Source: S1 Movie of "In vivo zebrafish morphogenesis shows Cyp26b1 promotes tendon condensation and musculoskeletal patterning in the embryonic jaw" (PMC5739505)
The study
The authors use live imaging, mutants and cell transplants in zebrafish to ask how muscle, tendon and skeleton become integrated in the embryonic jaw, and what Cyp26b1, an enzyme that breaks down retinoic acid, does in this process.

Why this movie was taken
To follow ventral jaw muscle morphogenesis live in a wild-type embryo (left) and a cyp26b1 mutant (right; b1024, a likely null allele). Muscle is marked by 503unc:mCherry (white) and neural crest by fli1:EGFP (green). The first frame shows muscle only and the last shows both; where the display changes, and whether the sequence is replayed, is not stated. Confocal projections, ventral view, anterior left. The muscles followed are the intermandibularis (first pharyngeal arch), interhyal and hyohyal (second arch), and the somite-derived sternohyoideus. The printed clock reads about 53:00 in the first frame and 72:00 in the last (hours post-fertilization); frame interval not stated. Scale bar 50 µm. Some frames carry marks drawn by the authors.

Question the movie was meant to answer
How do the ventral jaw muscles and nearby neural crest change in shape, position and contacts over time, and does this differ between the two embryos?

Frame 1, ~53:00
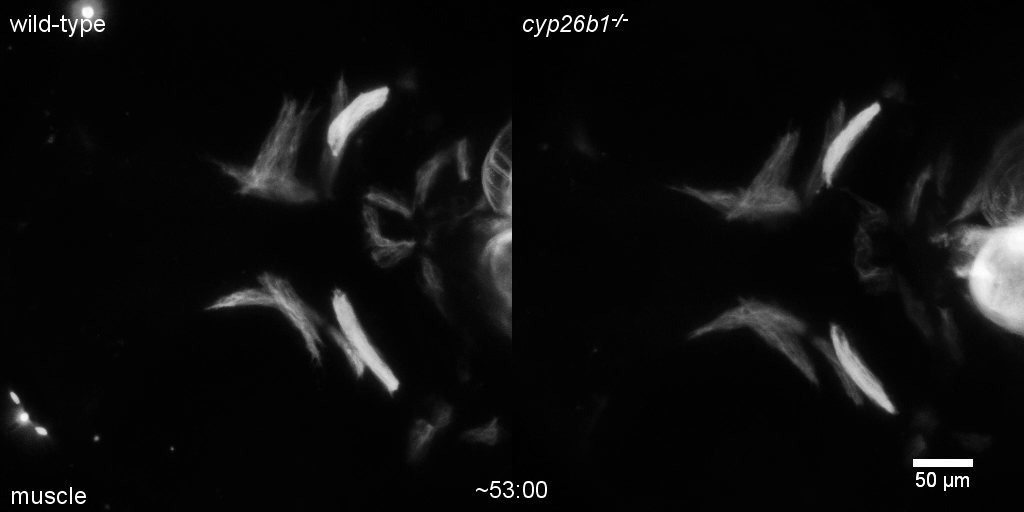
The embryonic jaw is assembling its ventral muscles, which will move the floor of the mouth and hyoid once anchored to the skeleton. The 503unc:mCherry reporter shows differentiating muscle. Neural crest, not displayed yet, supplies the cartilage and tendon that muscles must find. In zebrafish generally, posterior intermandibularis and interhyal later join as a protractor of the hyoid (PMC2270811), hyohyal links the two sides of the second arch, and sternohyoideus, from migrating somite-derived precursors, pulls the hyoid back. Losing Cyp26b1 should leave retinoic acid too high in places normally cleared of it; the experiment asks whether muscle shape, position and contacts then go wrong.

At ~53 hours the pattern is immature. The small, loose frame of thin fibres at the midline ahead of the heart is probably intermandibularis; the short strands splayed behind it are probably interhyal and hyohyal, with sternohyoideus beside the heart. The very bright oblique pair further out is probably the jaw-closing adductor mandibulae, reported to make myosin before the other jaw muscles (PMC2270811), and the large crossed bundles in front are probably eye muscles.

The mutant has the same basic set, so muscle specification is not grossly lost. Its midline frame is fainter and less regular, but tilt could contribute.

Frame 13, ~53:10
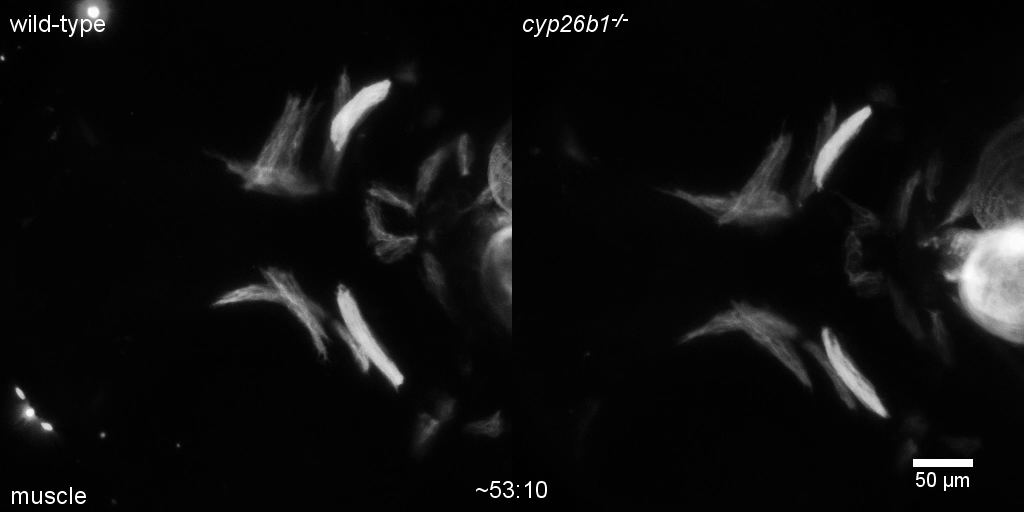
The jaw muscles hold their arrangement over these ten minutes, so any attachment or remodelling is proceeding too slowly to see here. The mutant's muscles shift forward together by about 7–8 µm, whereas the wild type's shift a few micrometres backward and rotate slightly; in both, lengths, angles and overlaps are kept. Opposite shared motions fit each embryo settling or drifting in its mount, rather than growth, muscle migration or shortening. Fibre elongation and tendon attachment generally take hours in zebrafish.

The heart region, at the rear, is the main place where outlines change, most clearly in the wild type. A beating chamber caught at different phases probably explains this, not morphogenesis.

The mutant's midline frame stays fainter and more ragged than the wild type's, so that contrast is at least not a single-frame accident, though viewing angle remains a possible cause. Neither embryo has yet brought the left and right intermandibularis and interhyal tips together at the back of the frame.

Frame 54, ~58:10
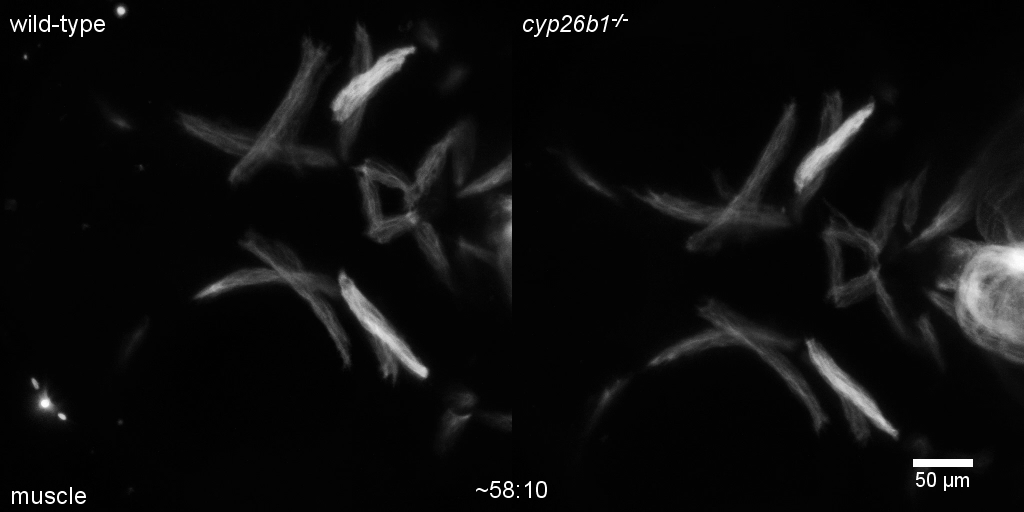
The jaw is building its midline junction between first- and second-arch muscles, which will let them pull together on the jaw and hyoid. In the small frame just ahead of the heart, the front bar is probably anterior intermandibularis and the sides posterior intermandibularis; the strands diverging behind are interhyal. In zebrafish this junction anchors at the basihyal cartilage (PMC10445799).

In wild type the tips are already close at about 55:00, where the authors' arrows point, some 11–13 µm apart. They draw in steadily, and by 58:10 the bundles have straightened and fibres bridge the last gap, though more dimly than the bundles themselves. The mutant's tips are about twice as far apart at 55:00, roughly 25–30 µm, and are still about 8 µm apart at 58:10. Its convergence is therefore under way at a similar pace but behind.

Neural-crest tendon precursors probably guide or anchor the tips, and excess retinoic acid could disturb them, but neural crest is not displayed. Tip proximity in a projection does not prove attachment.

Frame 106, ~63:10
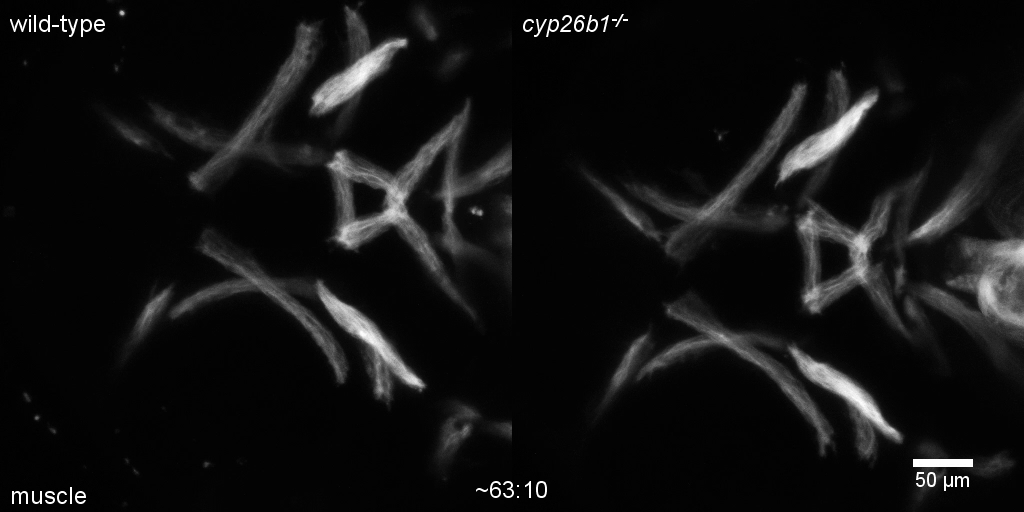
The second-arch hyohyal muscles are now linking left to right, adding a transverse strap behind the junction. In wild type their tapered tips face each other across a small gap at about 60:40, touch by about 62:00 and form a nearly continuous strand by 63:00, where the authors' solid arrowhead points. This looks like elongating fibres converging on a midline anchor, probably neural-crest-derived tendon, though none is displayed.

Ahead of it, the wild-type hub consolidates into a brighter X, and the interhyals extend into long, straight arms; rising reporter signal fits continued differentiation, although a change in focus or tilt could add apparent length.

The mutant also closes its hub, by about 60:20 and some two hours after the wild type, supporting delay rather than failure there, but its interhyals stay shorter. Its hyohyals are patchy: by 63:00 only a thin strand crosses the midline, ending on a short segment that is still separate from the rest of the muscle on one side. From about 61:40 a small spur also projects backward from the hub, into the gap where the open arrowhead points, probably misplaced fibres. Excess retinoic acid may be disrupting the midline anchors, but muscle signal alone cannot show this.

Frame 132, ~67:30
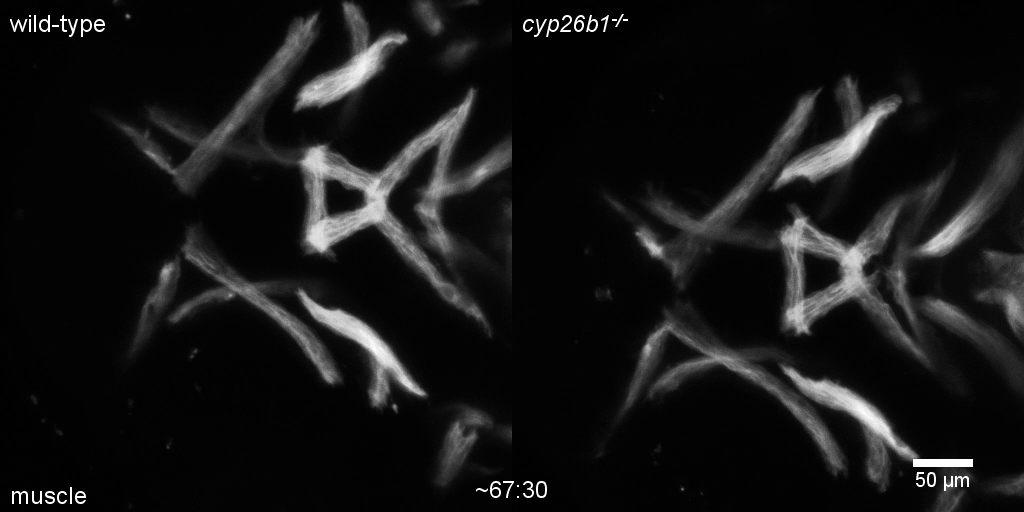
The wild-type jaw is growing forward and drawing out its muscles as it does. Between 63:10 and 67:30 the triangle formed by intermandibularis and the midline hub advances by roughly 15 µm with little change in size, while the outer ends of the interhyals stay behind or move slightly back. The interhyal arms therefore lengthen steadily by about a quarter. Growing jaw and hyoid cartilage probably pulls on anchored fibres that add sarcomeres as they lengthen. The hyohyal strap bends into a forward-pointing chevron instead of separating, which suggests its midline join holds; the tip of the probable sternohyoideus overlaps it.

The mutant's interhyals lengthen at least as much proportionally but remain shorter, so elongation itself is not blocked. Its hyohyals also become continuous: the gap on one side closes by about 65:20, leaving a strap across the midline. But a ragged knot forms at its midpoint, and from then fibres grow forward from this knot toward the spur already projecting from the hub, until the two nearly meet by 67:30. The abnormality is thus becoming an extra connection between two junctions rather than a missing one. Misplaced midline tendon could cause this, though the precursors are not displayed.

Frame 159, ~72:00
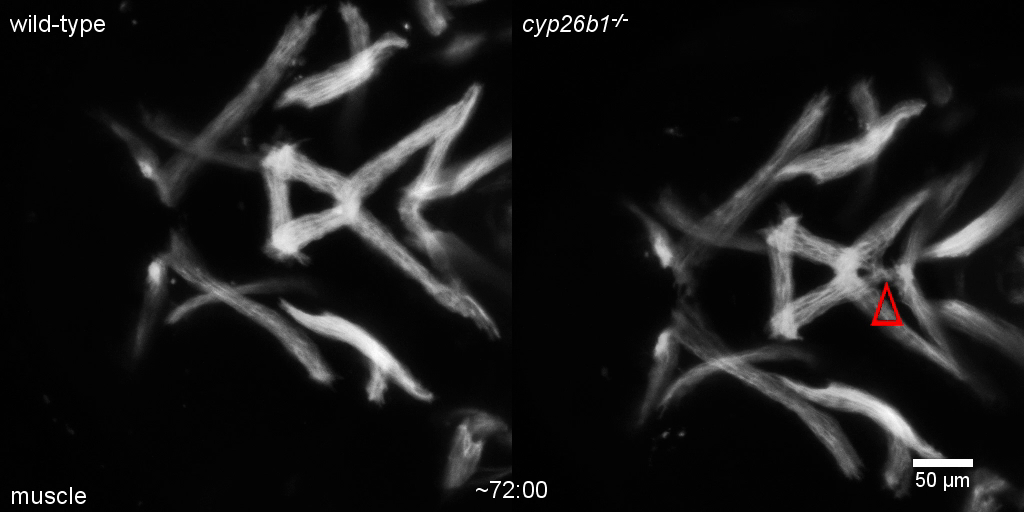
The wild-type jaw is still pulling its muscle framework forward, and the intermandibularis is now lengthening with it. Its front advances about 30 µm but the hub only 20–25 µm, so the bundles joining them stretch by roughly 15%. The interhyals also lengthen as their outer ends stay nearly fixed. The steady pace fits growing cartilage drawing out anchored fibres, not contraction. The hyohyals thicken into a smooth, continuous chevron that overlaps the tip of the probable sternohyoideus. This need not be a shared attachment: sternohyoideus is known to reach the ceratohyal by its own long tendon (PMC10445799), so the muscles may simply cross.

The mutant's hub hardly advances, though its neighbouring muscles shift backward, so drift hides some growth. Its interhyals still lengthen, but their bundles look frayed. Its hyohyals now also form a bent strap, but with a knotted apex tied to the hub by a mesh of fibres, where the open arrowhead points. The bridge is established by about 69:00 and persists to 72:00, which weakens simple delay as an explanation for this junction. Fibres attaching in the wrong place are more likely, but neural crest remains undisplayed.

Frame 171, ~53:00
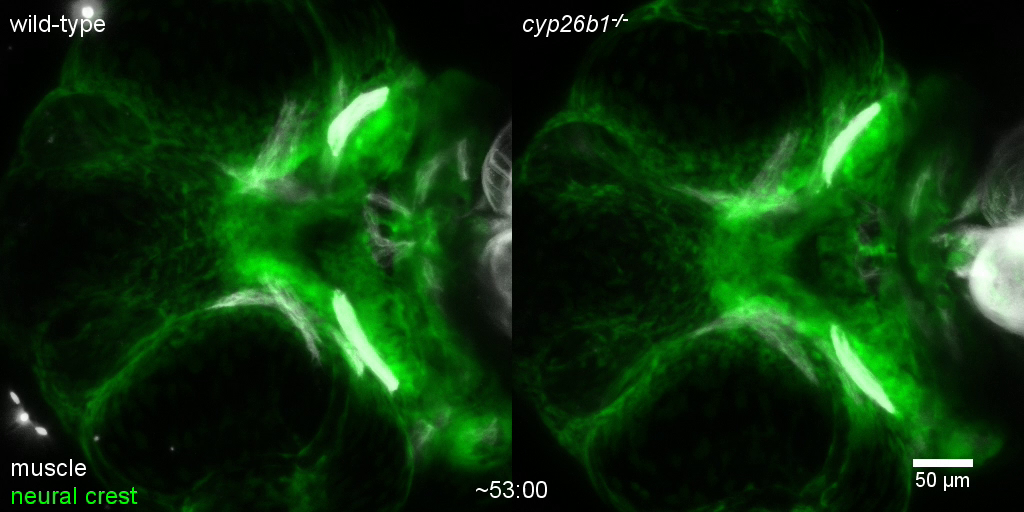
The jaw has not reverted: the sequence restarts at ~53:00, now with neural crest displayed, so this is the tissue setting before the midline muscle junction forms. Crest mesenchyme, which will supply cartilage and tendon, already fills the arches in both embryos and converges toward the midline. Loss of Cyp26b1 has therefore not grossly removed it.

The thin intermandibularis and interhyal fibres lie within this mesenchyme, so tendon precursors could already be near their tips. In the wild type, a bright fli1:EGFP-positive cluster sits at the midline beside the converging fibres. In the mutant, a short EGFP-positive strip lies between the left and right fibres, which look sparser. Both are candidate anchor sites, but fli1 also marks vessel endothelium and a projection cannot show contact.

The long anterior bundles follow the inner edges of the eyes, supporting their identity as eye muscles; the very bright oblique pair, set in lateral arch crest, fits the jaw-closing adductor.

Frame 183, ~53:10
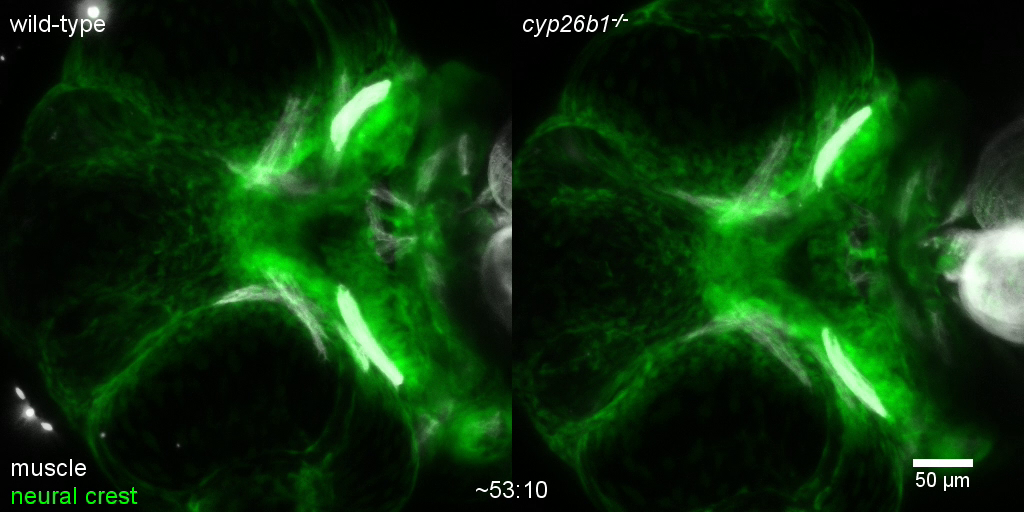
The jaw's crest and muscle have not visibly rearranged over these ten minutes, but the crest signal now settles what moved. In the mutant, crest mesenchyme, the thin midline fibres and the bright lateral muscles all shift forward together by roughly 5–8 µm, keeping their relative positions. In the wild type, crest and muscle also move together, but slightly backward and sideways. Fibres are therefore not migrating through the mesenchyme, and because the two embryos move in opposite directions, settling or drift explains this better than growth.

The fli1:EGFP-positive midline structures also keep their places, beside the converging fibres in the wild type and between the left and right fibres in the mutant. Ten minutes is too short to tell lasting tissue from cells passing slowly. The mutant strip runs front to back on the midline toward the heart, so a small artery is a real possibility as well as a tendon anchor. Whether muscle tips gather on it would help decide.

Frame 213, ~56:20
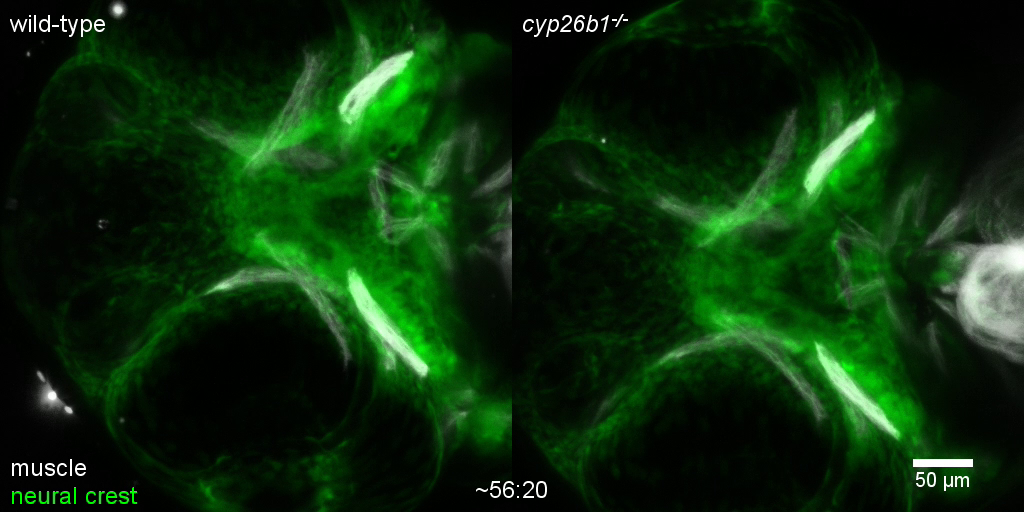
The wild-type jaw is bringing its midline muscle junction together on a neural-crest-rich site. The intermandibularis and interhyal bundles become straighter and more distinct, and at 55:00 the authors' arrows mark left and right tips only about 12 µm apart. Those tips lie beside a compact fli1:EGFP-positive midline cluster that brightens by 56:20. This strengthens the case that the cluster includes tendon precursors guiding or anchoring the fibres: in the study's companion movie, labelled tenoblasts condense at this same place in a control embryo by about 57:00. Vessel endothelium could still contribute, and overlap does not prove attachment.

The mutant also forms clearer bundles, so fibre differentiation continues, but at 55:00 its arrowed tips are about 30 µm apart and remain some 17 µm apart at 56:20. Crest mesenchyme surrounds them, yet no comparable bright cluster has gathered where they should meet, and the midline strip dims into diffuse signal from about 54:00. In the companion movie, tenoblasts of a cyp26b1-knockdown embryo likewise stay spread out between the bundles. Excess retinoic acid may therefore be disrupting the local condensation of tendon precursors rather than removing crest wholesale.

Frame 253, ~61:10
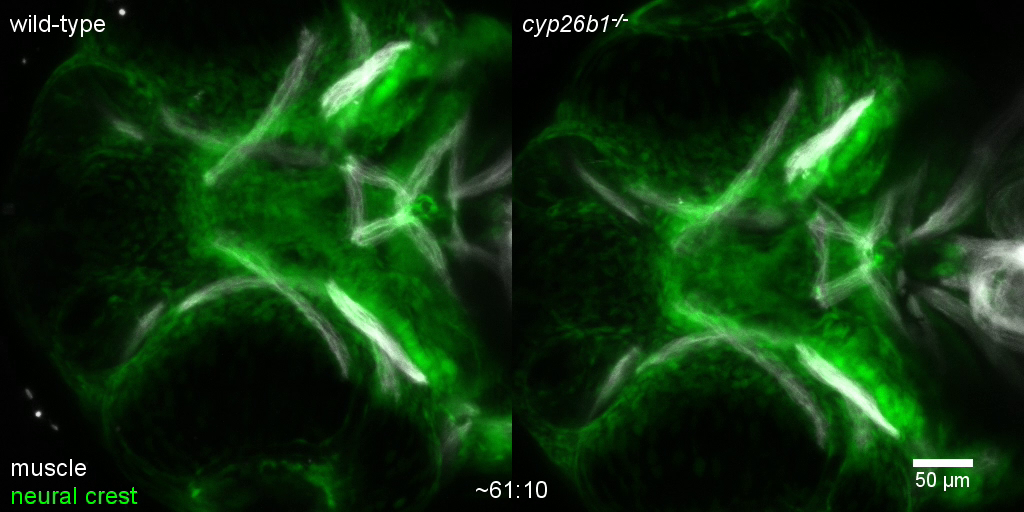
The jaw is closing its midline muscle junction in both embryos, but the mutant does so about two hours later. In the wild type, intermandibularis and interhyal tips draw in beside the fli1:EGFP-positive cluster, are bridged by about 58:00, just before the authors' arrows at ~59:00, and form a tight hub by 61:10. The mutant's arrowed tips are still further apart at ~59:00 but meet in a comparable hub by 61:10.

A small EGFP-positive cluster brightens between and just behind the mutant tips from about 58:00 as they converge. The mutant can therefore gather such cells, only later, so its tendon precursors may be delayed rather than missing. Whether the cells draw the tips in or merely accompany them cannot be told here.

By 61:10 the wild-type cluster has opened into small loops behind the hub, and a fainter loop lies behind the mutant hub. These look more like vessel endothelium than tendon, so only EGFP close to the tips remains a good anchor candidate. Muscle frame and midline crest advance together by roughly 15 µm in both embryos, while crest beside the jaw-closing muscles moves less, which fits midline jaw growth, though drift may contribute.

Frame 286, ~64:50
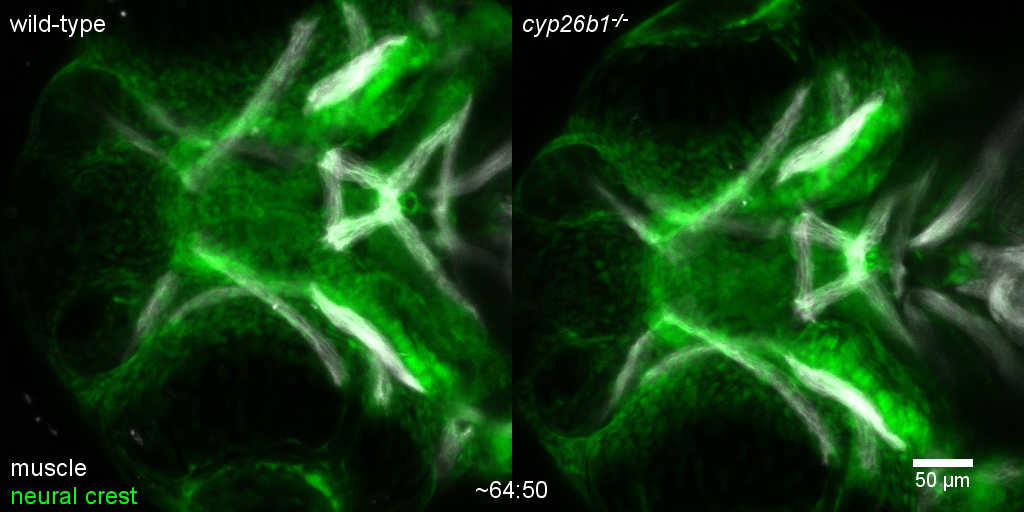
The wild-type jaw is closing its hyohyal strap and lengthening its interhyals. By ~63:00, at the authors' solid arrowhead, the left and right hyohyals form an almost continuous strand with only weak fli1:EGFP at the join. That does not mean tendon cells are few: in the study's companion movie, labelled tenoblasts flank this join in a control embryo at ~63:00 and pack it densely by ~65:40, so fli1:EGFP reports them poorly. The interhyals grow from roughly 80 to 105 µm as the hub moves forward and their outer ends stay behind and spread sideways.

Just behind the wild-type hub, the EGFP-positive loops resolve into a small closed ring with a dark centre, which suggests a vessel in cross-section. Hypobranchial arteries run near here in zebrafish, along the ventral midline (PMC8091578).

The mutant has a similar, smaller EGFP-positive structure in the gap behind its hub, so local fli1:EGFP cells are present. Its hyohyals link thinly across the midline by 63:00 and more firmly by 64:50, but on one side remain broken. A spur from the hub reaches into the gap at the open arrowhead. Bright muscle hides any EGFP within the hub itself, so tendon there cannot be judged.

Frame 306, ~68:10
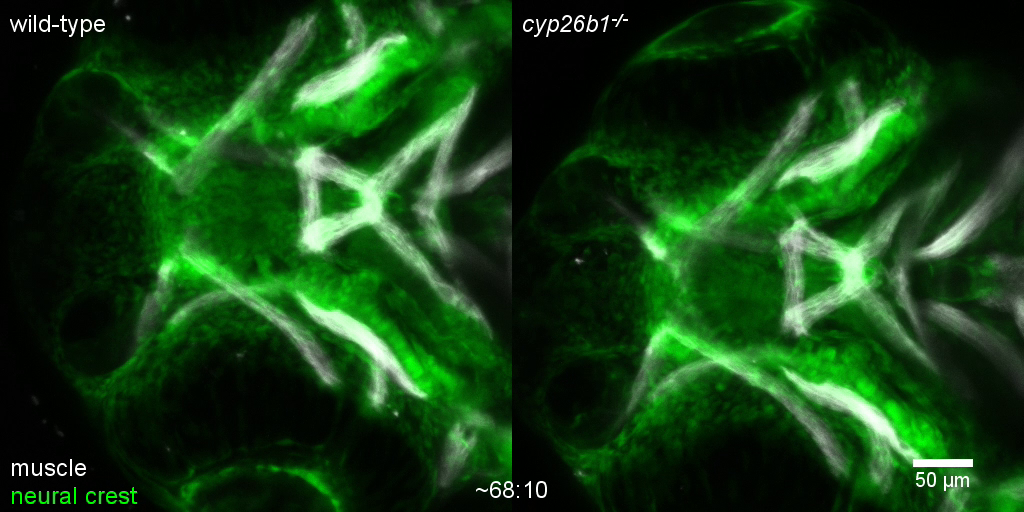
The jaw is lengthening its ventral muscles while their midline joins hold, partly in step with the surrounding tissue. In the wild type, the hub and the front tips of the jaw-closing muscles advance by about 12–15 µm, so part of this may be whole-head growth or drift, although the crest bed beside those muscles moves less. The intermandibularis front gains slightly more, and the interhyals lengthen by nearly a fifth. Differential growth, probably of crest-derived cartilage, pulling on anchored fibres explains both. The hyohyals bend into a chevron with little fli1:EGFP at the apex, which says little about tendon because this reporter shows tenoblasts poorly there.

The mutant's interhyals lengthen at least as much proportionally but stay shorter, so stretch-driven growth survives. Its hyohyals become continuous by about 65:20, but their midpoint is a ragged knot from which fibres grow forward to meet the spur from the hub by about 67:30. Compact EGFP lies in the small muscle-free gap beside this new bridge, which favours misplaced attachment over loss of local cells.

The wild-type ring behind the hub moves forward with it but grows dimmer and looks open. A vessel changing focus or remodelling could explain this; its identity is not settled.

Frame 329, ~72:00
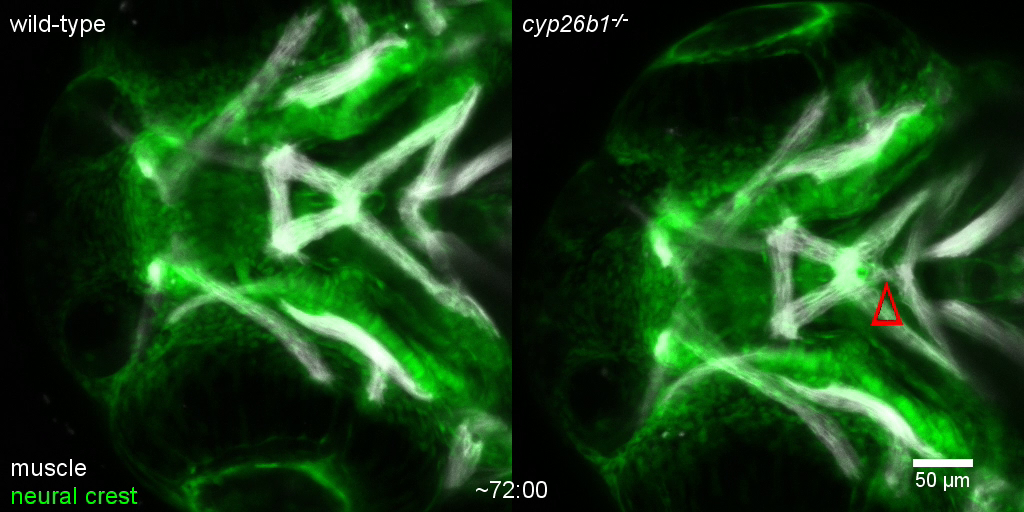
The jaw is pulling its ventral muscle framework forward faster than the tissue beside it. In the wild type, the intermandibularis front advances by roughly 27 µm and the hub by 19 µm, while the jaw-closing muscles' front tips gain only about 10–12 µm and their crest bed less. The interhyals lengthen by some 15% as their outer ends stay nearly fixed. This steady, uneven advance fits growing crest-derived cartilage stretching anchored fibres, rather than drift alone. The hyohyal chevron remains continuous, and the EGFP-positive ring behind the hub travels forward with it.

The mutant's interhyals stretch at least as much proportionally, partly because their outer ends shift backward with neighbouring muscles, but they end at about 90–120 µm against some 145–150 µm in the wild type. Its hyohyals are joined in a bent strap, yet a mesh of fibres still ties their knotted apex to the hub, at the open arrowhead. Compact fli1:EGFP fills the small gap in that bridge. Tendon precursors there are therefore probably misorganised, with fibres attaching in the wrong place, rather than crest being absent. Only tendon markers could confirm this in the mutant.

